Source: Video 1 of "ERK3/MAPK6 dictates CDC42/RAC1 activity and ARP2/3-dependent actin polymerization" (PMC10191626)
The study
The authors ask what the atypical MAP kinase ERK3 (MAPK6) does in the actin cytoskeleton and in the movement of human mammary epithelial and breast cancer cells, mainly by depleting it and comparing with control cells.

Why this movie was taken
It is one of four movies of random single-cell motility in culture, two of control cells and two of ERK3-knockdown cells. By the caption this one shows control MDA-MB231 cells (triple-negative breast cancer line; control carries a non-targeting shRNA). Green is GFP; the paper calls the cells GFP-expressing in some places and GFP-actin-expressing in others. Cells were plated on collagen-coated chambers and imaged on a confocal microscope (10x objective) every 30 min for about 20 h. Single panel. Cells were detected and tracked automatically in Imaris; the coloured lines are tracks, apparently coloured by time as in the bar above the clock. The small pale dots are not explained, but are probably the software's spot markers. Scale bar 100 µm.

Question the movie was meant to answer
How do individual control cells move over about 20 h, and how far and how fast do they travel?

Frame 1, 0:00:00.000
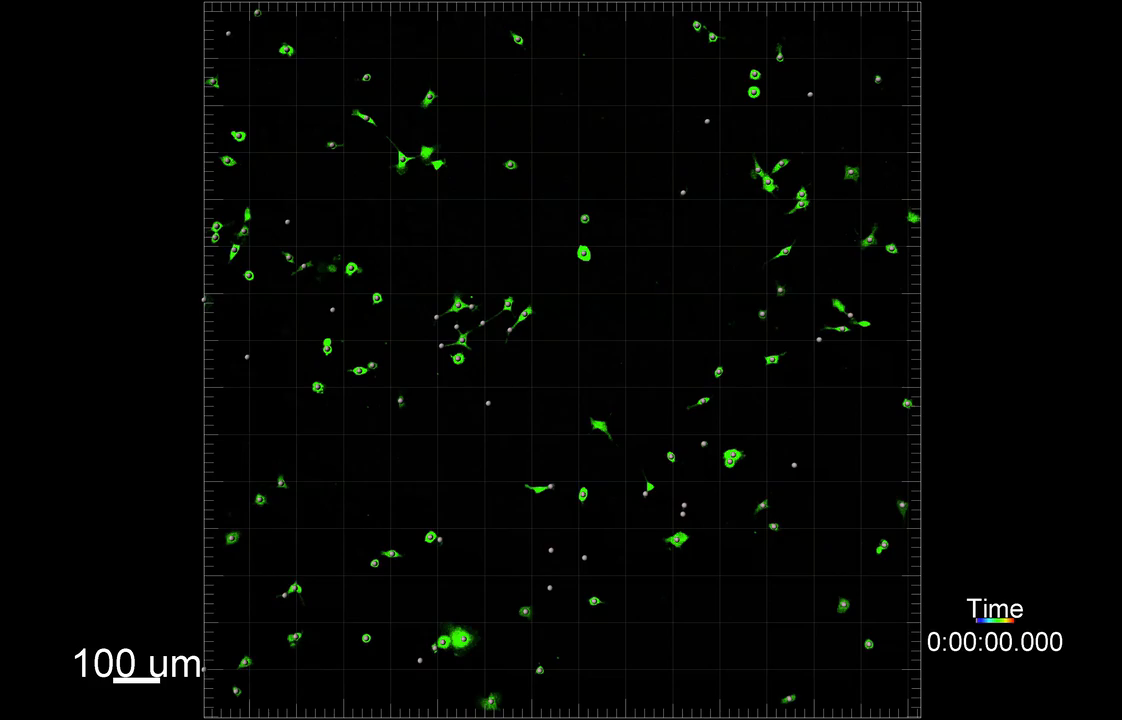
These are control MDA-MB231 breast cancer cells, a mesenchymal-like line with weak cell-cell adhesion, scattered sparsely on collagen so that most can move as individuals. In such cells generally, integrins grip the collagen, Rac- and Cdc42-driven actin polymerisation pushes the front forward, and RhoA-driven myosin contraction pulls up the rear. With no imposed gradient, each cell must choose its own front, so persistence and turning set how far it gets. ERK3 is still present here, so this population supplies the baseline for the knockdown.

At time zero the cells are at mixed stages of spreading and polarisation. Many are compact and round, probably incompletely spread or weakly adherent, and a few could be preparing to divide. Others are spindle-shaped or have several thin processes, some reaching about a cell length or more, which shows that they already hold the collagen at separated points. Several cells sit in pairs or small groups, so contact could influence some paths. Brightness varies widely, probably through uneven GFP expression, and cannot be read as actin content.

No tracks exist yet, so shape only hints at who will migrate. Some markers sit on process tips or where no cell is visible, so not every track need represent a cell.

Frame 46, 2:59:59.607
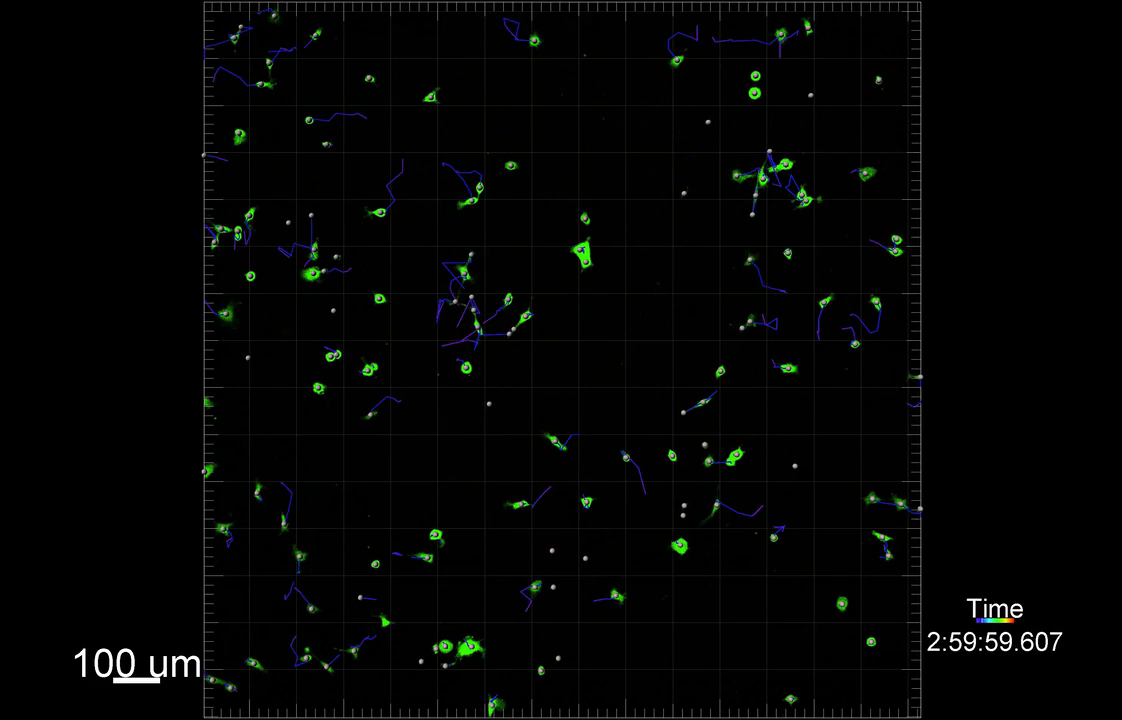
Over three hours the population splits into movers and stayers, although all the cells share one collagen surface and no gradient was imposed. The fastest cells end roughly 100-150 µm from where they began, about 35-50 µm per hour, which in such cells implies repeated cycles of front protrusion, adhesion and rear release. Some paths are fairly straight, while others kink, curve or double back.

Some of the movers are probably newborn. One compact cell near the upper left is replaced by two by 0.5 h, and one round cell near the lower left by two at 1 h, most likely divisions. Each pair then spreads, elongates and separates, reaching roughly 100 µm apart by 3 h.

Many compact, round cells barely shift, including one close pair, suggesting that they have not polarised. Elongation is not enough, however: a spindle cell in the central group keeps its long process and stays put, perhaps held by adhesions it has not released. One large cell spreads from rounded to angular almost in place, so it gains substrate contact without travelling. By contrast, a cell with a long, thin process loses it within 30 minutes and then migrates away.

Cell-free markers remain fixed, and process-tip markers in the central group add tracks, so these should not be counted as cell movement.

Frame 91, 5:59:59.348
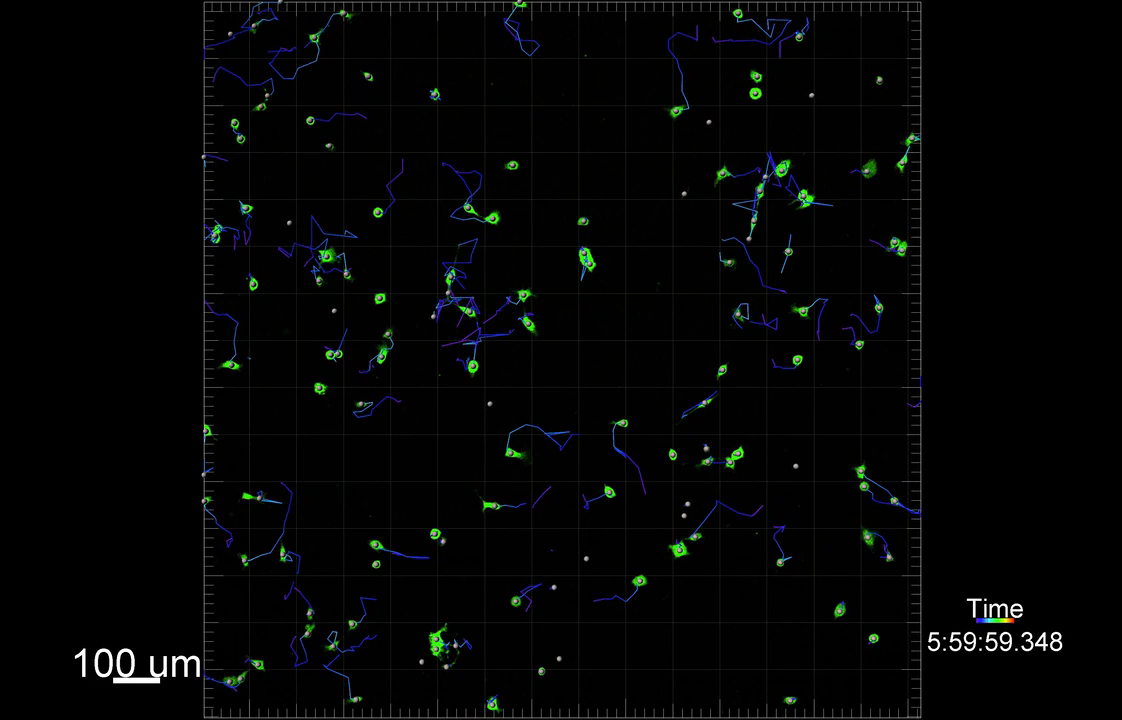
Moving and staying turn out to be states that individual cells can switch between. Two early movers in the upper left, one above the other, round up at about 3 and 4 h and stop. In the other direction, a tight rounded pair between the left and central groups separates at 4 h: its dim member leaves first and travels about 70 µm by 6 h, while the brighter one elongates and moves less.

The long process was not what held the anchored spindle cell in the central group. It shortens from 3.5 h and is gone by 4.5 h, so its adhesions could be released, probably with help from myosin contraction, yet the cell becomes short and broad and shifts only about 30 µm.

Established movers still cover about 100 µm in three hours, similar to the earlier pace. One goes nearly straight, while another sweeps through an arc as its broad front shifts, suggesting gradual reorientation of Rac-driven protrusion. Another migrates up to a large neighbour and remains beside it, so contact may stall it.

Spreading is also reversible: the large angular cell narrows. A second very large cell becomes ragged, with scattered fragments beside it, consistent with retraction or death. Elsewhere, one cell is replaced by two compact cells by 5 h, probably by division.

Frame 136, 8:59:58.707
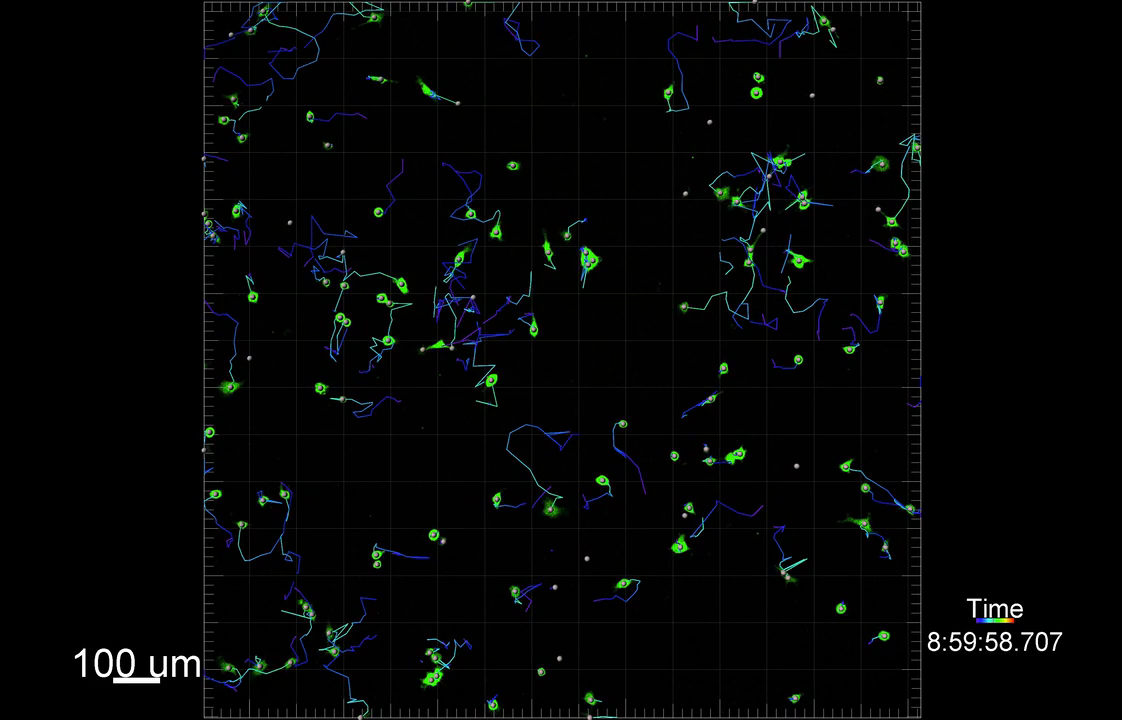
Control cells keep switching between resting and migrating, and the switch can be abrupt. A cell near the top that had been compact since 6 h has become a long spindle by 9 h, mostly after 8.5 h, so front and rear can probably polarise within 30 minutes. In the left group, a cell whose path had been tangled becomes a mover and covers about 150 µm in three hours (roughly 130 µm net), perhaps because one protrusive front now dominates. In the central group, the neighbour of the formerly anchored spindle cell leaves and ends roughly 100 µm away, while the spindle cell itself stays.

Stopping also occurs: the cell that swept through an arc advances for about two hours, then slows and flattens into a broad, dim shape, consistent with loss of a single front. A close, rounded pair shifts together by about 75 µm, so contact need not prevent movement, while another pair stays put.

The ragged large cell now has a brighter, more compact body, making retraction more likely than death. In the central group, one cell rounds up brightly at 7 h and loses its marker, so the zigzag track there partly reflects tracking error.

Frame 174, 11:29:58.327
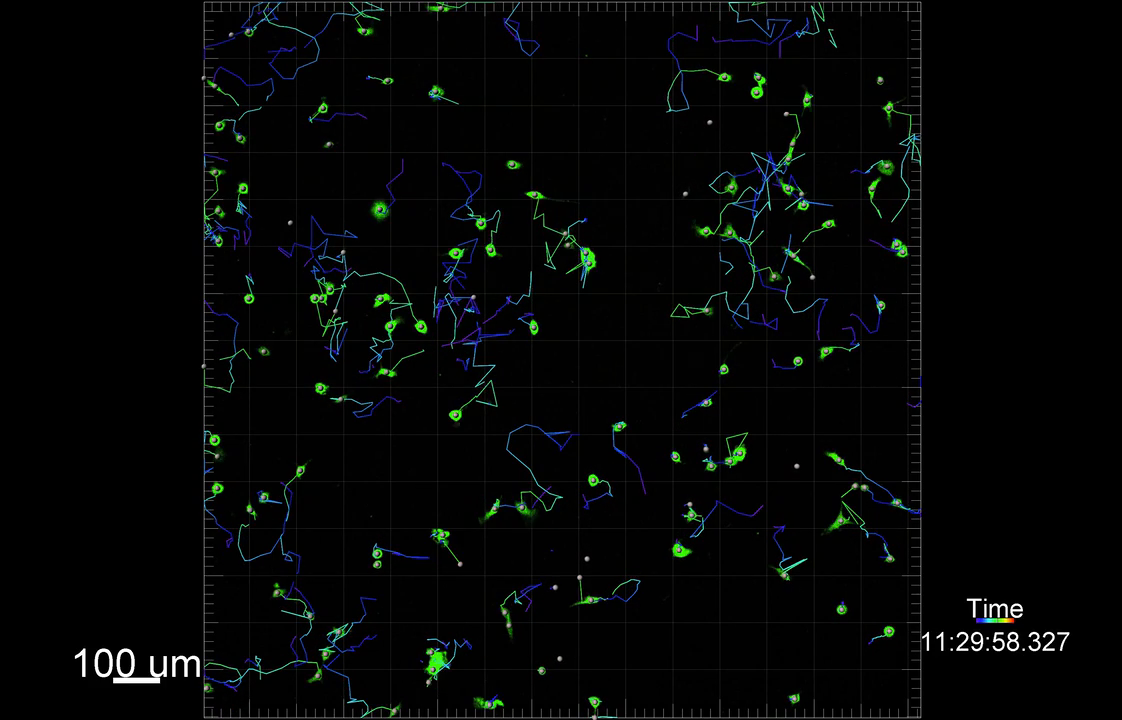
Spreading, polarising and travelling remain separable steps, and cells pass through them repeatedly. The arc-sweeping cell that had flattened and stalled brightens and backtracks about 60 µm to lie beside a neighbour, so its stop was a pause. Another mover, just left of the central cluster, advances about 110 µm by 10.5 h, becomes star-shaped, then stretches sideways and turns, leaving a thin trailing process. Competing protrusions probably formed before one front won.

A spindle cell in the central group covers over 100 µm in roughly 1.5 h, then stalls, showing how brief fast runs can be. The long-running left-group mover keeps going until 10.5 h, then rounds up and stops. In contrast, a small resting cell above that group abruptly spreads in all directions by 11.5 h without travelling, which would fit new adhesion with Rac-driven protrusion that has not yet picked a front. A round pair near the top stays put, so inactivity can also last for hours.

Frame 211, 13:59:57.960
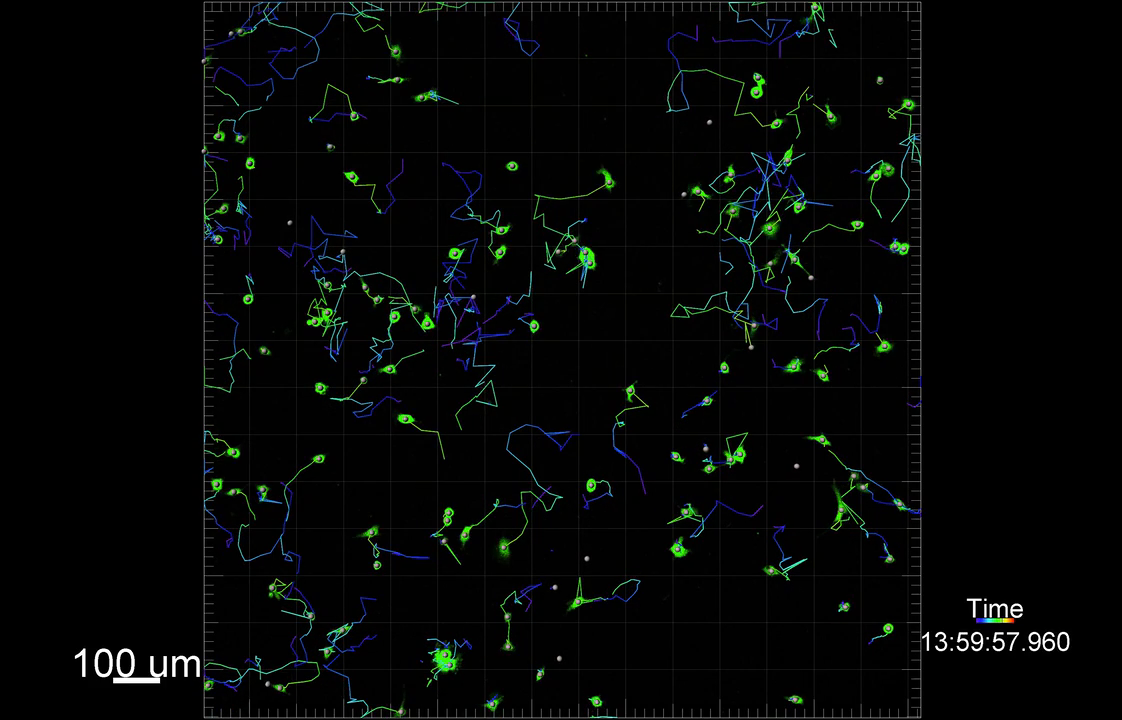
Cells that had spread without direction, or paused, now choose a front and leave. The small cell above the left group, which had spread in all directions, becomes angular, elongates and then ends roughly 100 µm away. This supports the guess that one protrusive zone wins after spreading. The mover left of the central cluster reverses and advances about 160 µm back along the thin process it had left behind, fastest around 12.5-13 h, so a trailing process can probably become the new front.

Persistence is still limited. One cell below the left group heads one way for an hour, then reverses sharply, covering about 230 µm for a net 110 µm; its track breaks at the turn, so the software undercounts it. The arc-sweeping cell and its neighbour both move off, so their contact was temporary.

Cells are also dividing. Close to that neighbour's path, a resting round cell becomes lobed at about 12 h and by 13 h is replaced by two rounded cells. In the left group, a compact cell and a small dim cell lying against it draw out into a strand about 100 µm long, then come apart by 13.5 h as three separate marked cells. The markers in the strand therefore followed real cells, and the compact one had probably divided. The former long-running mover stays rounded beside them.

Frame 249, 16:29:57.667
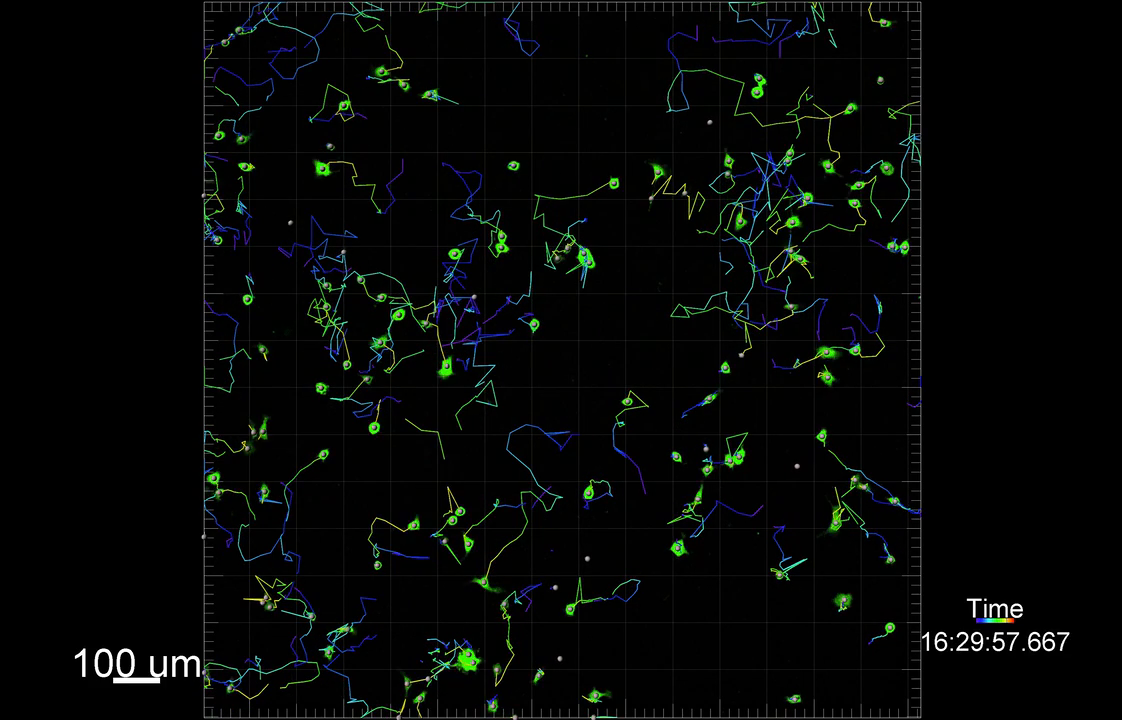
Late in the recording, control cells are still starting, steering and resetting polarity, with no general slowdown visible. A cell at the upper right keeps one direction for about 150 µm (roughly 60 µm/h), while a lower-left cell makes a hairpin turn, probably by shifting its front gradually. In the left group, a compact cell stretches into a spindle by 16 h, then shortens and broadens farther along, about 100 µm from its starting point. That sequence fits front extension followed by myosin-assisted rear retraction.

Near the lower right, a compact cell spreads in all directions by 15 h but does not travel, so spreading alone still does not select a front. The very large cell near the bottom shifts about 45 µm, arguing against death.

A bright, unmarked doublet near the left edge appears at 14.5 h with no visible parent cell and vanishes by 16 h, so it is probably floating or loosely attached cells rather than a division. A zigzag track at upper centre partly reflects jumps between a moving cell and a fixed marker.

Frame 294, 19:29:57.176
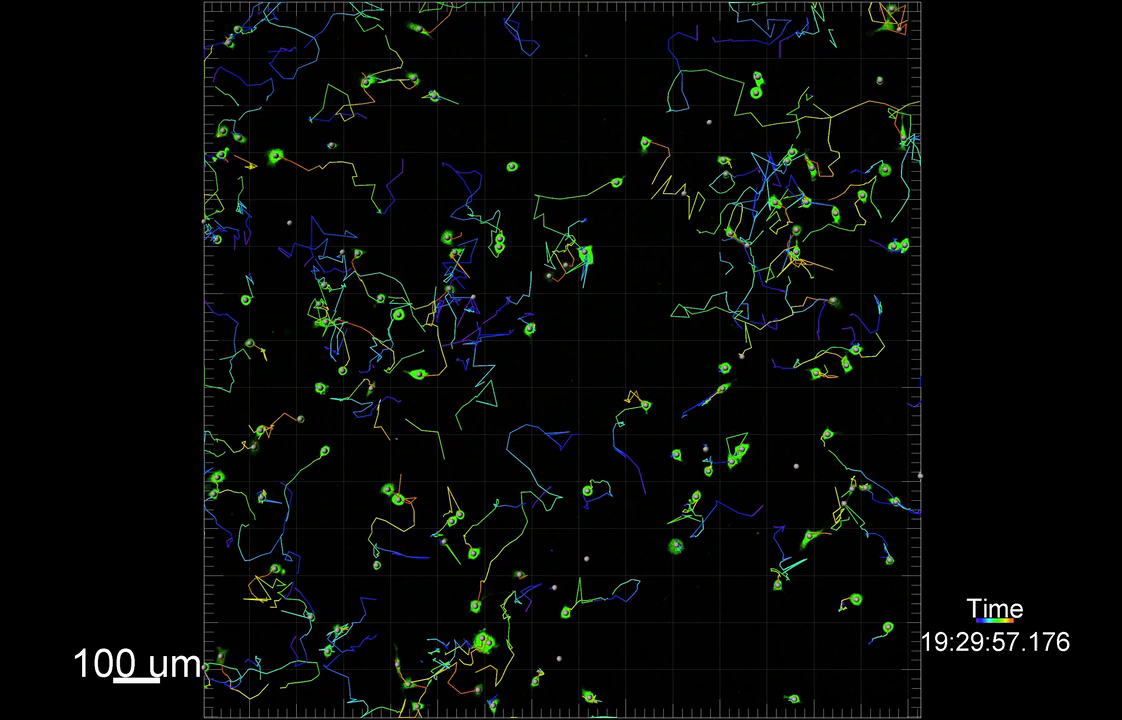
At the end of about 20 h, control cells still travel at roughly their early pace. One at upper left covers about 100 µm, mostly after 17 h, so motility probably persists without exhausting the cells.

The earlier rules recur. A cell right of the left group turns sideways, stretches into a spindle by 18 h, then stalls. Lower down, the arc-sweeping mover holds still with a long, thin process whose tip lies close to a small neighbour. By 18.5 h it has lost all but a faint strand, and by 19.5 h it has shifted about 50 µm, fitting adhesion release followed by myosin-assisted retraction.

Spreading still need not lead to travel: the lower-right cell that had spread in all directions becomes compact after shifting only about 30 µm, while another, right of centre, flattens and dims in place.

Below the left group, two cells meet by 18 h and stay side by side for 1.5 h, so contact may be stalling them; their tracks may have swapped identities. Several close pairs never leave, leaving a strongly mixed baseline for the knockdown comparison.

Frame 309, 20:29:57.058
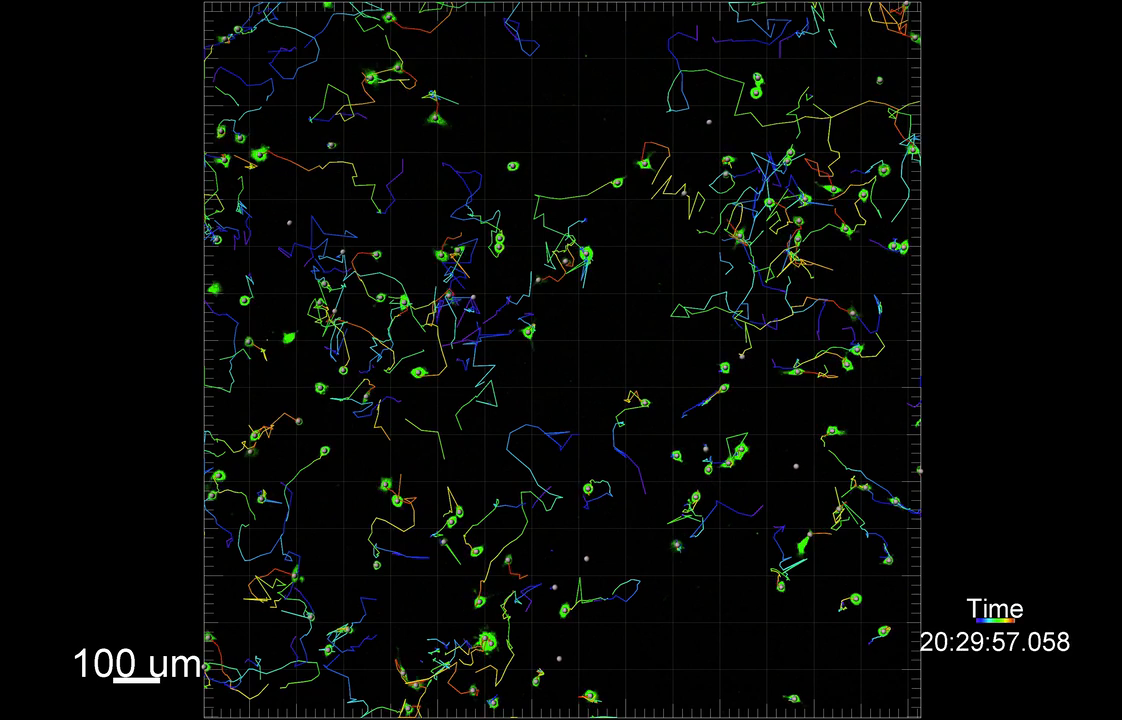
Past 20 h, control cells are still completing the polarise-advance-retract cycle, so nothing here points to fading motility. In the left group, a broad cell stretches into a spindle by 20 h and is compact again by 20.5 h, roughly 85 µm from its place at 19.5 h, fitting front protrusion then myosin-assisted rear retraction. Its marker stays behind, so the software misses this run.

Near the top, a cell that had travelled little also extends, then broadens and shifts about 50 µm, showing that long rest does not preclude migration. An upper-centre mover turns sharply, covers about 35 µm in 30 minutes and then slows, probably by replacing its front.

Several close pairs stay put. The two cells that met below the left group remain neighbours, which strengthens the case for contact-associated stalling without proving it. A bright, unmarked cell reaches the left edge as a sliver at 20 h and is fully in view by 20.5 h, so it is probably entering the field rather than dividing.

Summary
Control MDA-MB231 cells on collagen behave as individuals that repeatedly switch between resting, spreading, elongating and travelling, and some divide on the way. At time zero they are mixed: compact, spindle-shaped or bearing thin processes. By 3 h they have split into movers and stayers, although no gradient was imposed, and at least two compact cells have probably divided, their products separating by about 100 µm. Between 3 and 9 h some movers round up and stop, while resting cells elongate or leave, so resting and moving are reversible states. Between 9 and 14 h some cells stop, spread in all directions, then pick a front and leave; further probable divisions occur at about 12-13 h. Until the end at 20.5 h, cells still start, turn and pause, with no obvious general slowdown.

From other work, integrin adhesion, Rac- and Cdc42-driven protrusion and RhoA-myosin contraction would power these steps. The GFP shows shape and position but not those activities. Separate control of front, adhesion and rear probably explains why spreading, elongation or loss of a process alone does not guarantee travel.

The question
The movie answers this partly. Control cells move intermittently on winding paths. Active runs reach about 35-60 µm/h, while resting cells hardly shift. A rough linking of cells between frames gives a typical speed near 15 µm/h at the start and the end alike. The frames at 3, 9 and 16.5 h show this best. One upper-right track suggests about 370 µm of net travel between 6 and 16.5 h, although it touches a rounded pair at 12.5 h; that pair remains almost in place for the whole 20.5 h. Population distance and mean speed cannot be read reliably: fixed cell-free markers, broken tracks, jumps, divisions and missed cells distort counts, and 30-minute sampling shortens winding paths. ERK3's effect cannot be judged without the knockdown movies.

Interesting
1. Losing a long process sometimes precedes movement (before 3 h, about 18.5 h), but not always: a central spindle cell lost its process by 4.5 h and was still within about 40 µm of its starting place at 20.5 h. Adhesion at the tip may hold some cells until myosin contraction frees them, while others lack a new front. The sequences are clear in a few cells, but the cause is a guess. Image paxillin every minute and cut processes with a laser, with and without myosin inhibition.

2. Some cells spread in all directions before leaving (11.5-14 h), but others spread and stay (15-19.5 h). Spreading may be a state in which fronts compete and one does not always win. Confidence is moderate for the pattern, low for the mechanism. Follow a Rac biosensor and locally photoactivate Rac.

3. Several compact cells and pairs stay put for 20 h while their neighbours travel. They may be weakly adherent, held by contact, or stably less motile. The persistence is clear, but its cause is unknown. Measure adhesion and viability, separate pairs, then re-image sorted or replated cells to test whether the difference is inherited.

